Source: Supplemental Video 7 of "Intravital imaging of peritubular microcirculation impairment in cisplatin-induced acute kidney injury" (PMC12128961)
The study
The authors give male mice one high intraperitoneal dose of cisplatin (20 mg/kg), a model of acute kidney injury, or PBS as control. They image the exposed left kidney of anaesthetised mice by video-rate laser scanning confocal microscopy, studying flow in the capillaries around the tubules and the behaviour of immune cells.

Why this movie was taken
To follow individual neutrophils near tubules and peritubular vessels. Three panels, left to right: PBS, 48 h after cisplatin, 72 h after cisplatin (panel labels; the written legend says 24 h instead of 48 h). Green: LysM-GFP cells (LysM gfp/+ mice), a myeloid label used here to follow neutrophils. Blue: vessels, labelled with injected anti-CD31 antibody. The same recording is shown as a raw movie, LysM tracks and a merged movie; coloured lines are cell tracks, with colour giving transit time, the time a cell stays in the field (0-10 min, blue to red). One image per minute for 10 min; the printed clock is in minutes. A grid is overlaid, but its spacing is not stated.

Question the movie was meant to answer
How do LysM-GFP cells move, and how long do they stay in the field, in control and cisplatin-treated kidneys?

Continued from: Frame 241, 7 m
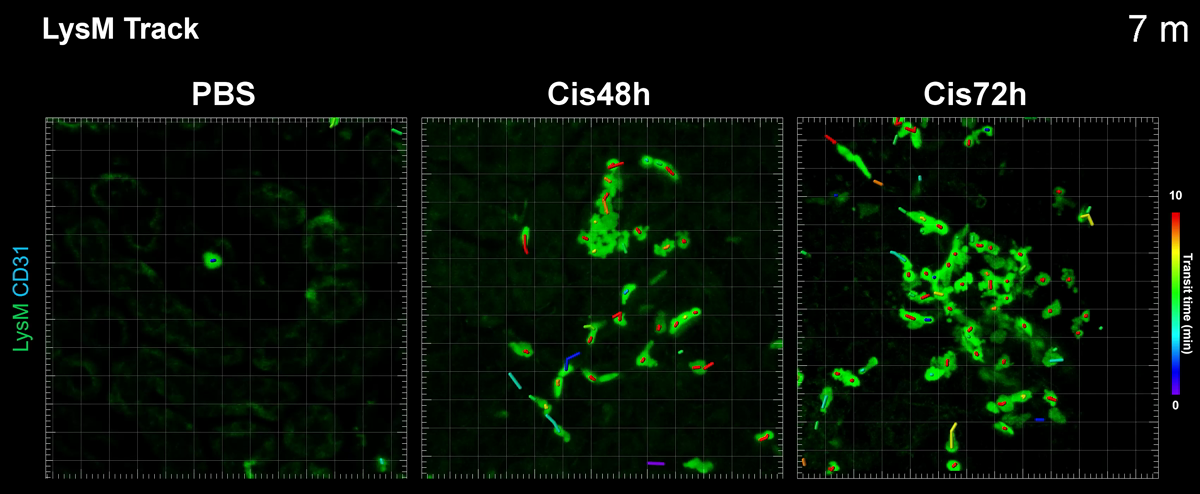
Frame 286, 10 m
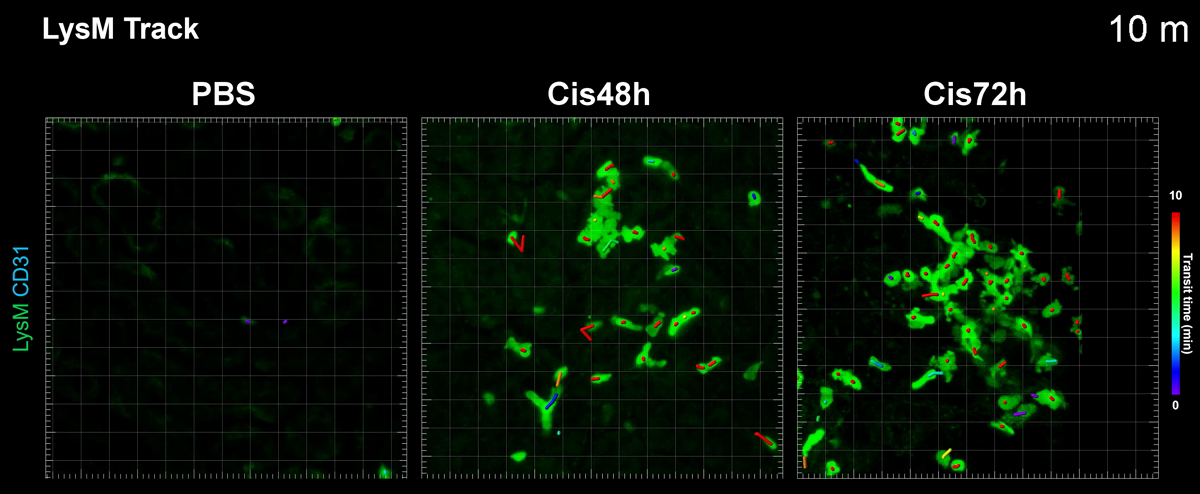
After cisplatin, long-staying myeloid cells keep moving locally without leaving. At 48 h, the cell left of the column and one above the lower tubule carry long-duration tracks that double back into a V, which fits probing or being jostled while retained. The column keeps several long-duration tracks, though its crowded base is incompletely tracked. In the Y at the capillary branch, a brief track passes a long-duration one that barely moves. A mobile cell may have squeezed past a retained one, but swapped identities are as likely in such tight contact. On the lower bend, a long-staying cell remains after its neighbour departs. The lower-edge group crosses out of the field leaving only a very brief track, although it was in view for most of the recording, so fast-moving cells have their transit times underestimated.

At 72 h, the core again holds mostly long-duration stubs while marginal cells stretch and shift. One cell that had lain against a ragged neighbour, and another that had reached the core's left margin, both stand apart again by 10 m.

In the control, the rounded cell and later arrivals leave only brief tracks, supporting short stops, although cells at the field edge stay longer. Cells arriving this late necessarily receive short times, so brief tracks near the end do not prove rapid passage.

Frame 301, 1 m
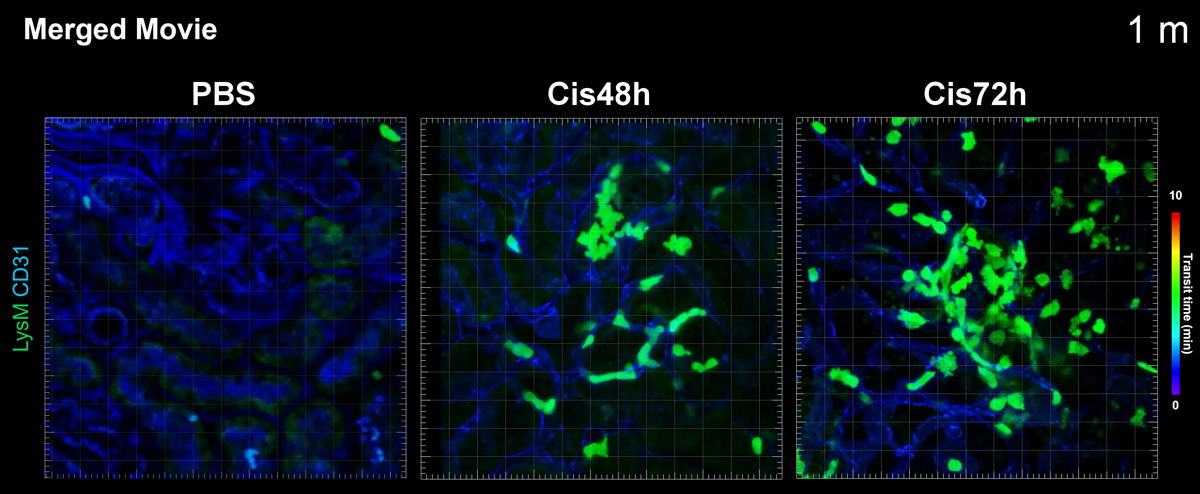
No new kidney time has passed: the same recording restarts at 1 m with CD31 restored, so the returning vessels and control cells are not a recovery. The merged view places the myeloid cells against the endothelium before tracks are drawn.

At 48 h after cisplatin, the strand along the lower tubule and the small cell left of the column carry both LysM-GFP and CD31-channel signal, and both lie on vessel lines. The small cell was long-staying, so at least some retention probably occurs inside or against capillaries. The column shows little CD31-channel signal, leaving its compartment unclear.

At 72 h, the left of the core overlaps CD31, while rounder cells to the right mostly do not, which fits partial tissue entry or vessels lying out of plane. Overlap is not proof of location: neutrophils themselves carry CD31 and can bind injected antibody. That could also explain the double signal of the briefly present control cell beside its vessel.

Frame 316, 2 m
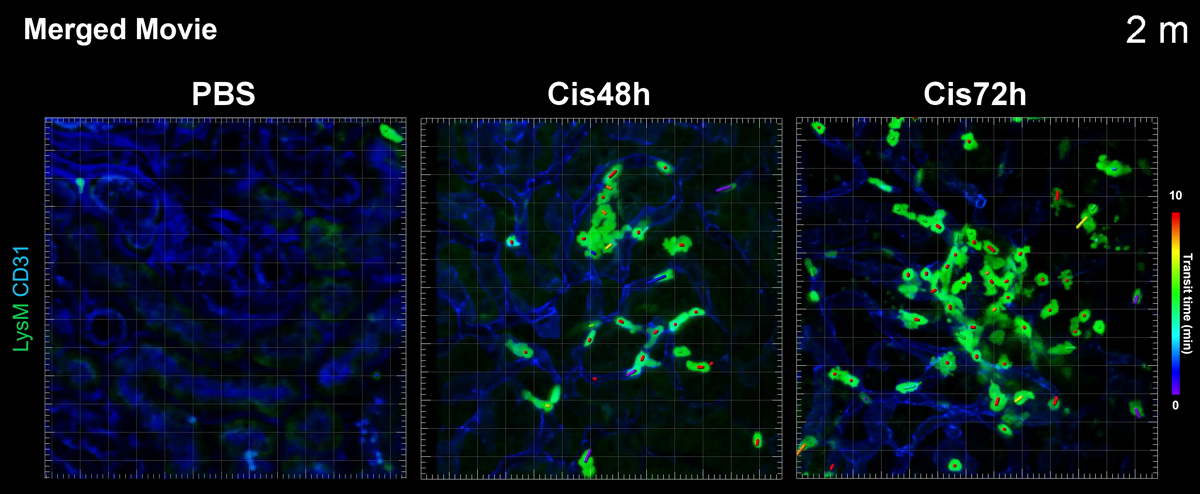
At 48 h after cisplatin, the small myeloid cell left of the column pulls in from an elongated to a rounder shape while staying at its vessel and carrying a long-duration track, as expected of a retained, motile cell. Its bright CD31-channel signal is stronger than in the neighbouring endothelium and changes shape with the cell. In the control, the double-labelled cell keeps that signal as it shifts. Both observations favour antibody on or in the myeloid cells, so I would correct my earlier inference: this overlap is weak evidence that they lie inside capillaries.

The strand again leaves its CD31-lined capillary nearly bare, yet a long-duration track point remains there without a visible cell. The tracking may have bridged an absence or linked different cells, so some transit times could be overestimated.

Long-duration tracks mark the column's upper part, while its base mixes long, intermediate and brief ones, suggesting more exchange or poorer cell separation there. The 72 h core holds.

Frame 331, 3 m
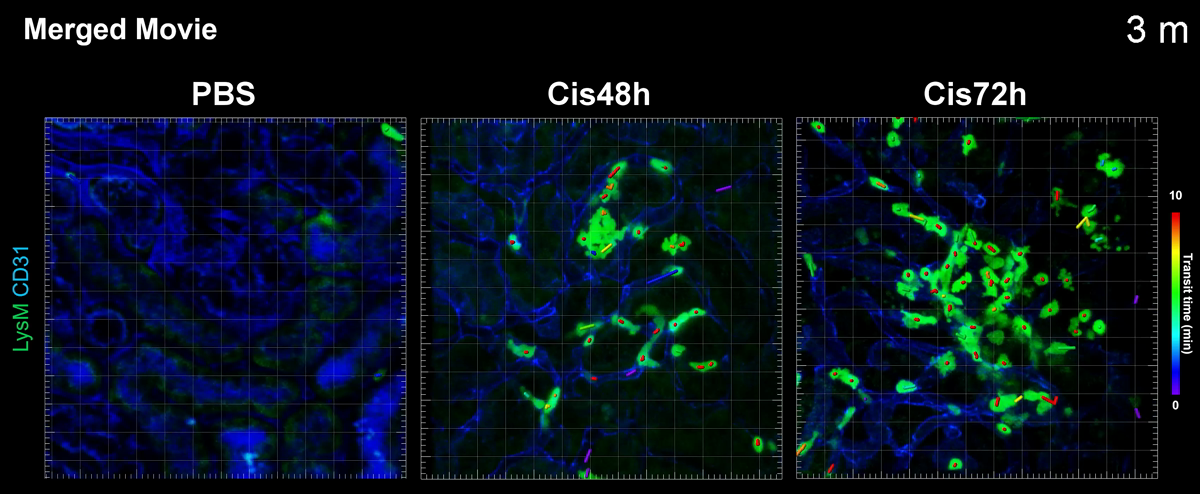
The control nephrons again appear to carry filtered label, and the merged view shows how selective this is. CD31-channel signal fills the lumen of the upper right-hand tubule within this minute and brightens in three lower profiles, while adjacent tubules stay dim inside intact autofluorescent rims. A focus shift should affect neighbours more evenly, so tubular flow remains the better reading. The small LysM-GFP cell near the right edge carries only a brief track. The double-labelled cell has not gone: it has moved about a body length up along its vessel, away from the tubule, which fits crawling or slow passage.

At 48 h after cisplatin, the lower-edge group slides on past the edge of the field, leaving a brief track, while the column holds. The S-shaped form pairs a long-staying cell with an untracked curved body above it, so tracks undercount cells in contact. At 72 h, a long-duration track lengthens beside the core's lower margin, so a long stay does not require complete arrest.

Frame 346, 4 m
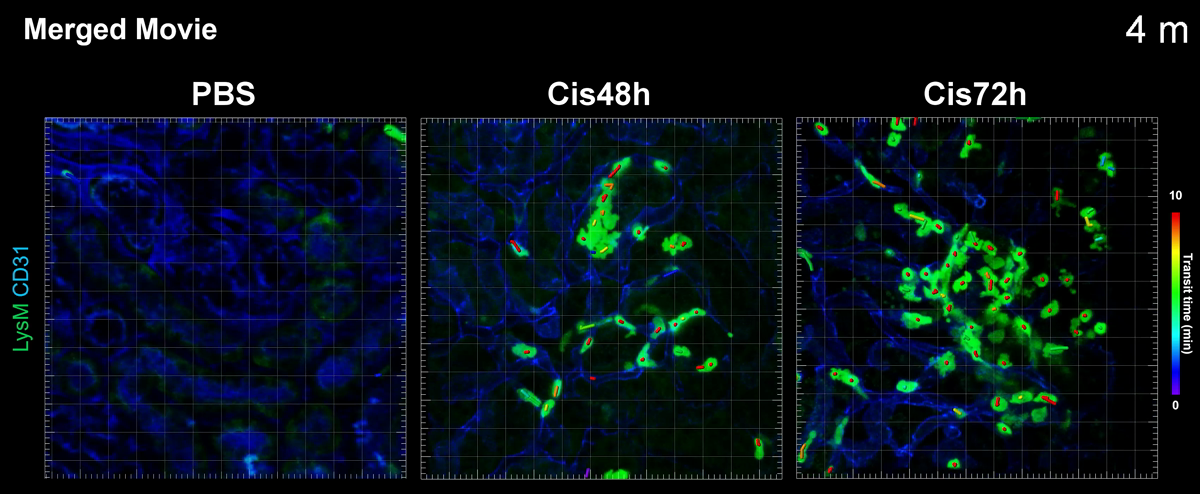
Fluid in the control tubules appears to clear filtered label unevenly. The lumen at the lower right edge loses most of its CD31-channel signal within this minute, while nearby lumens dim only partly. Bright spots along its border persist, so the lumen probably emptied without a large loss of focus. Those spots could be label stuck to or taken up by tubule cells, or small cells outside. The small LysM-GFP cell nearby fades, leaving only a brief track mark.

At 48 h after cisplatin, the long-staying cell left of the column stretches along its vessel again, and its CD31-channel signal elongates with it, so its earlier rounding was reversible. The lower-edge group comes back into view, shifted along the edge but without a track, so it was probably one moving group whose transit time was cut short. Of the three bodies that separate at the lower left, the upper and lower right ones carry fairly long tracks. The left one carries two shorter tracks, so it may be two cells or a split track.

At 72 h, the upper-left cell thins along CD31-lined endothelium with a lengthening long-duration track, while the core holds.

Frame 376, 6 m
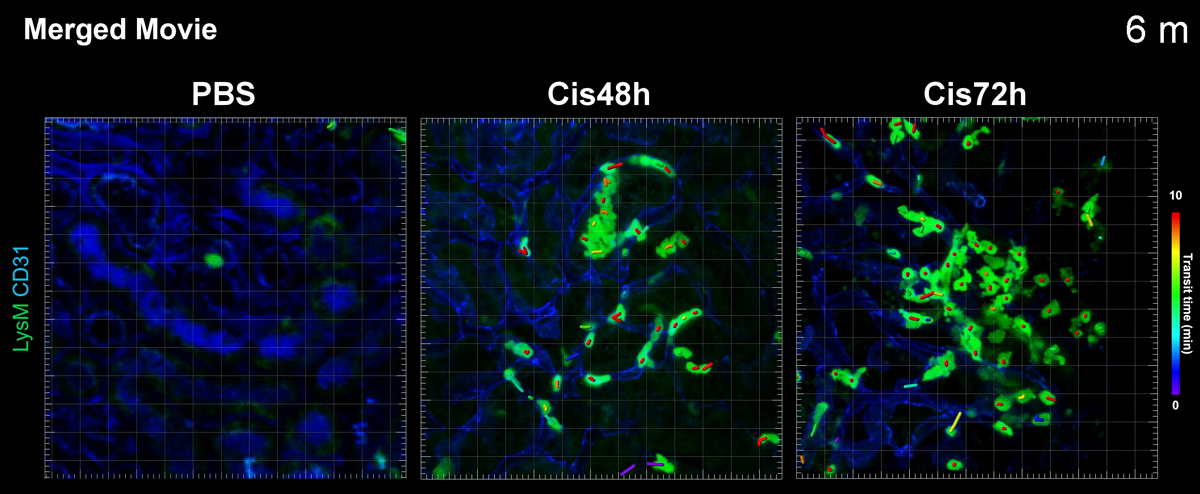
The control nephrons appear to pass filtered label along: one lower lumen peaks in the CD31 channel at 5 m, then a long curved lumen and several others fill by 6 m. A CD31-outlined ring right beside the curved lumen stays dark inside and unchanged, so a focus shift is unlikely. The LysM-GFP cell arriving by 6 m, unlike the earlier double-labelled one, shows no obvious CD31-channel signal. Antibody labelling of myeloid cells is therefore uneven, perhaps because this cell met less circulating antibody.

At 48 h after cisplatin, a long-staying cell across from the column stretches toward it along the tubule border and forms most of the arc, while the column keeps its own long-staying cell at its top.

At 72 h, the cell below and left of the core stretches at 5 m and touches a long-staying neighbour by 6 m, while its short-to-intermediate track stays behind. Tracking probably lost it on contact, so its short transit time may record joining, not leaving. On the upper-left vessel, a second long-staying cell advances from the corner toward the first.

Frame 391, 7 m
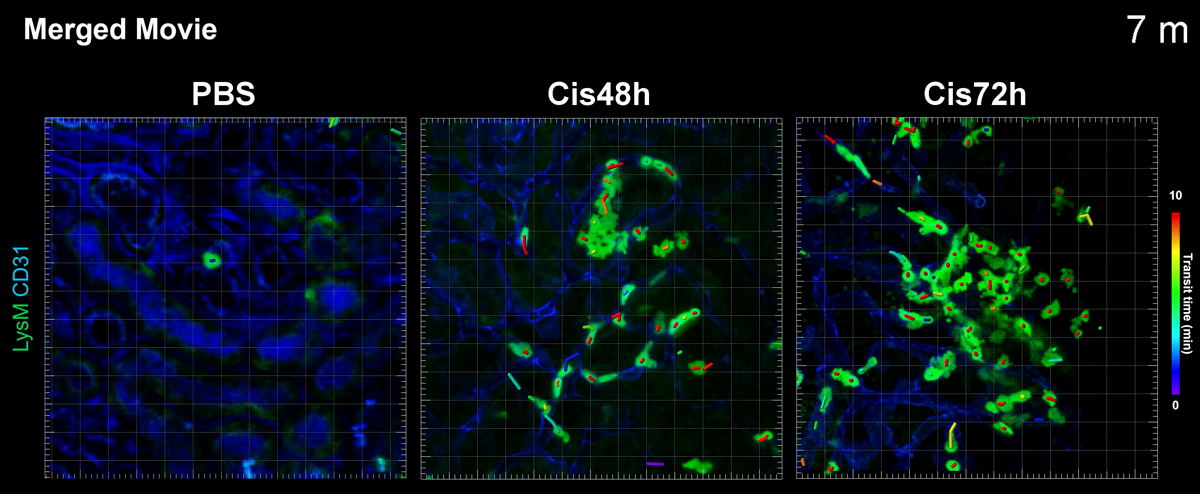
Myeloid cells at 48 h after cisplatin join longer-staying neighbours by moving along the tubule borders. A small rounded LysM-GFP cell beside the column moves up against its base, its track linking the two positions, so the base broadens at least partly by recruitment from nearby. Similarly, a cell with a brief track rounds the lower tubule and reaches a longer-staying cell. Shared capillary routes could bring cells together without chemical attraction. The "new" elongated cell above the lower tubule replaces a small, briefly tracked spot seen at 6 m, so it may be emerging into view rather than arriving by blood.

Contacts also break: the lower-bend crescent resolves into a long-staying cell and a separate elongated body. Another cell at the lower left disappears, leaving its track.

At 72 h the core holds. On the upper-left vessel the two long-staying cells meet between their two tracks, while left of the core a cell pulls away from a retained pair. In the control, the rounded cell remains while the long lumen's label dims.

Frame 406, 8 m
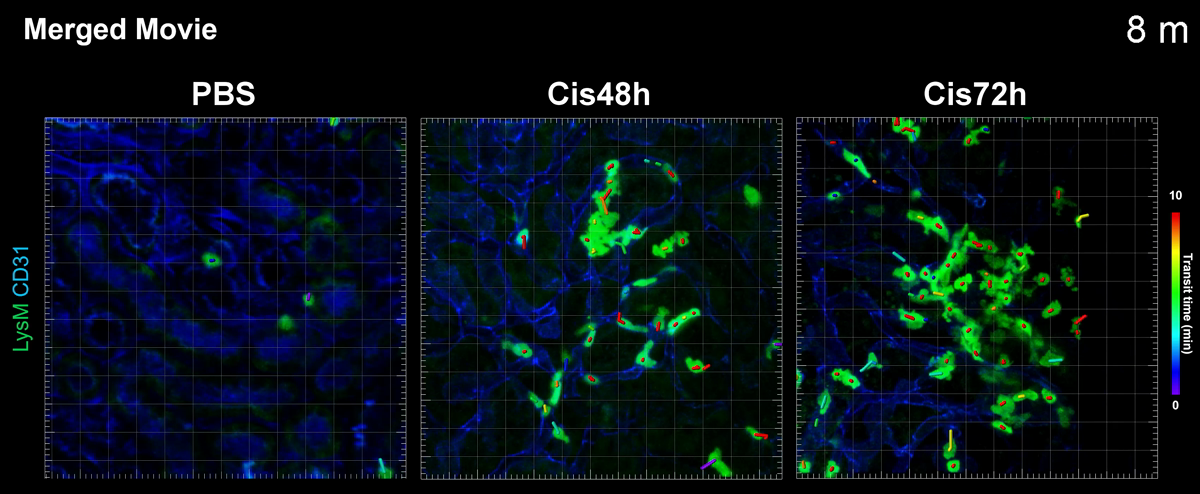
The control vessels gain two LysM-GFP cells within a minute, and real arrival now looks more likely than a focus change, because nearby CD31-outlined rings stay sharp while the long lumen and its neighbour dim. A brief track links the right-hand cell to the faint spot at 7 m, so it may have moved or brightened there. The other, still untracked, was probably delivered by blood. The earlier arrival barely shifts.

At 48 h after cisplatin, mobile cells separate from retained ones. The crescent's elongated body is gone while its long-staying neighbour remains, so departure, not retraction, best explains that loss. Likewise, the arc keeps its long-staying cell and loses a shorter-staying one. The cell left of the column rounds up again, and a long-staying cell beside the column's base joins it.

At 72 h, the joined upper-left body shortens but stays as large as the two cells together. It lies between two long-duration tracks that have no cells on them and now carries a short track of its own. The tracking seems to have bridged the gap left by both cells and counted the pair as a newcomer. The core holds.

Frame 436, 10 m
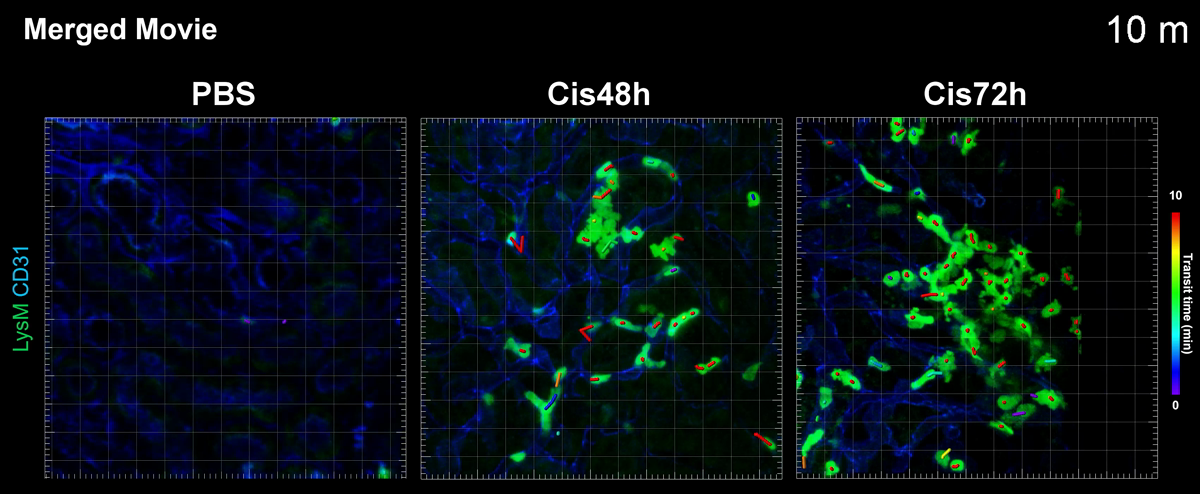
In the control, three LysM-GFP cells leave in sequence: the earliest arrival and the right-hand cell are gone by 9 m, while the third holds its place one more minute and leaves only a brief track by 10 m. A small body carrying CD31-channel signal appears beside it at 9 m and persists, and a faint fourth cell shows at 9 m only. With that small body and several upper vessels still visible, departure into flow now seems likelier than loss of focus, although tubules and a CD31-outlined ring elsewhere fade. Cells at the top edge and lower right corner stay.

At 48 h after cisplatin, retained and mobile cells coexist. The column stays, but the elongated cell above the lower tubule shifts steadily along its vessel away from it for two minutes, which fits crawling or slow passage. The lower-edge group passes out of the field, and a cell seen left of the column at 9 m is almost gone a minute later.

At 72 h, the joined upper-left pair draws out along its vessel until one end lies back on a long-duration track that was empty at 8 m. Two contacts reverse: a cell below the core separates from its ragged neighbour, and another detaches from the core's left margin. The core holds.

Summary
Peritubular capillaries supply the tubules and also bring in myeloid cells. From other work, cisplatin-injured tubule cells release chemokines that attract neutrophils (PMC6627318), and this recording fits that.

In the control, LysM-GFP cells are sparse. One travels along a vessel and is gone by 5 m. A rounded cell appears by 6 m, two more by 8 m, and all three are gone by 10 m, so they paused and then probably re-entered flow. A few cells at the field edges stay longer. CD31-channel signal fills and clears separate tubule lumens between 3 and 8 m, probably filtered label moving with tubular fluid.

At 48 h after cisplatin, a column of cells persists from 1 to 10 m. Around it, cells stretch along tubule borders, join longer-staying neighbours (7 m) and leave (8 m). A group near the lower edge migrates across the field at up to about one body length per minute.

At 72 h, a dense core is occupied throughout while cells at its margins join and leave. Two upper-left cells meet on their vessel at 7 m and stay together. Adhesion, plugging and entry into interstitium or tubules could each explain retention; in another movie of this study, erythrocytes still pass around a tubule ringed by LysM-GFP cells.

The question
The movie answers this partly. Control LysM-GFP cells are few, and those inside the field mostly stay briefly: the rounded arrival lasts about three minutes (6 to 8 m, gone by 9 m). After cisplatin, many cells stay close to the full 10 min and jostle locally, while others crawl or are carried along vessels and leave. The track view at 4 m and merged view at 10 m show this best, with long-duration stubs in the 48 h column and 72 h core.

Ten minutes is only a minimum stay. Tracks break the fast 48 h lower-edge group into very brief pieces although it is in view until 8 m, and bridge gaps elsewhere, so mobile cells are undertimed. The 72 h field loses coverage from the right from 3 m on, about a fifth by 10 m. One field per condition cannot establish a difference between 48 and 72 h.

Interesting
1. Control lumens fill and clear with CD31-channel signal at different times (merged 3 to 8 m), while neighbouring outlines hold. This could report filtration of free dye or antibody fragments and tubular flow. Moderately sure; inject an isotype-matched conjugate, free dye and a filtered tracer such as labelled inulin, and image faster.

2. The long-staying 48 h cell left of the column carries strong CD31-channel signal that changes shape with it, whereas the control arrival at 6 m shows none. Antibody may label myeloid cells unevenly, so overlap would not prove a cell lies inside a vessel. Moderately sure; use isotype controls, an endothelial reporter, a plasma dye and z-stacks.

3. Mobile cells join longer-staying neighbours at 48 h (7 m) and beside the 72 h core (6 to 7 m), but two of the 72 h contacts have broken by 10 m, and two 48 h cells use the same vessel in the same direction (1 to 3 m, 8 to 10 m). Shared capillary routes explain this at least as well as swarming-like attraction. Low confidence; test directional bias against vessel maps, block LTB4 or CXCR2 signalling, and use Ly6G labelling to confirm neutrophils.

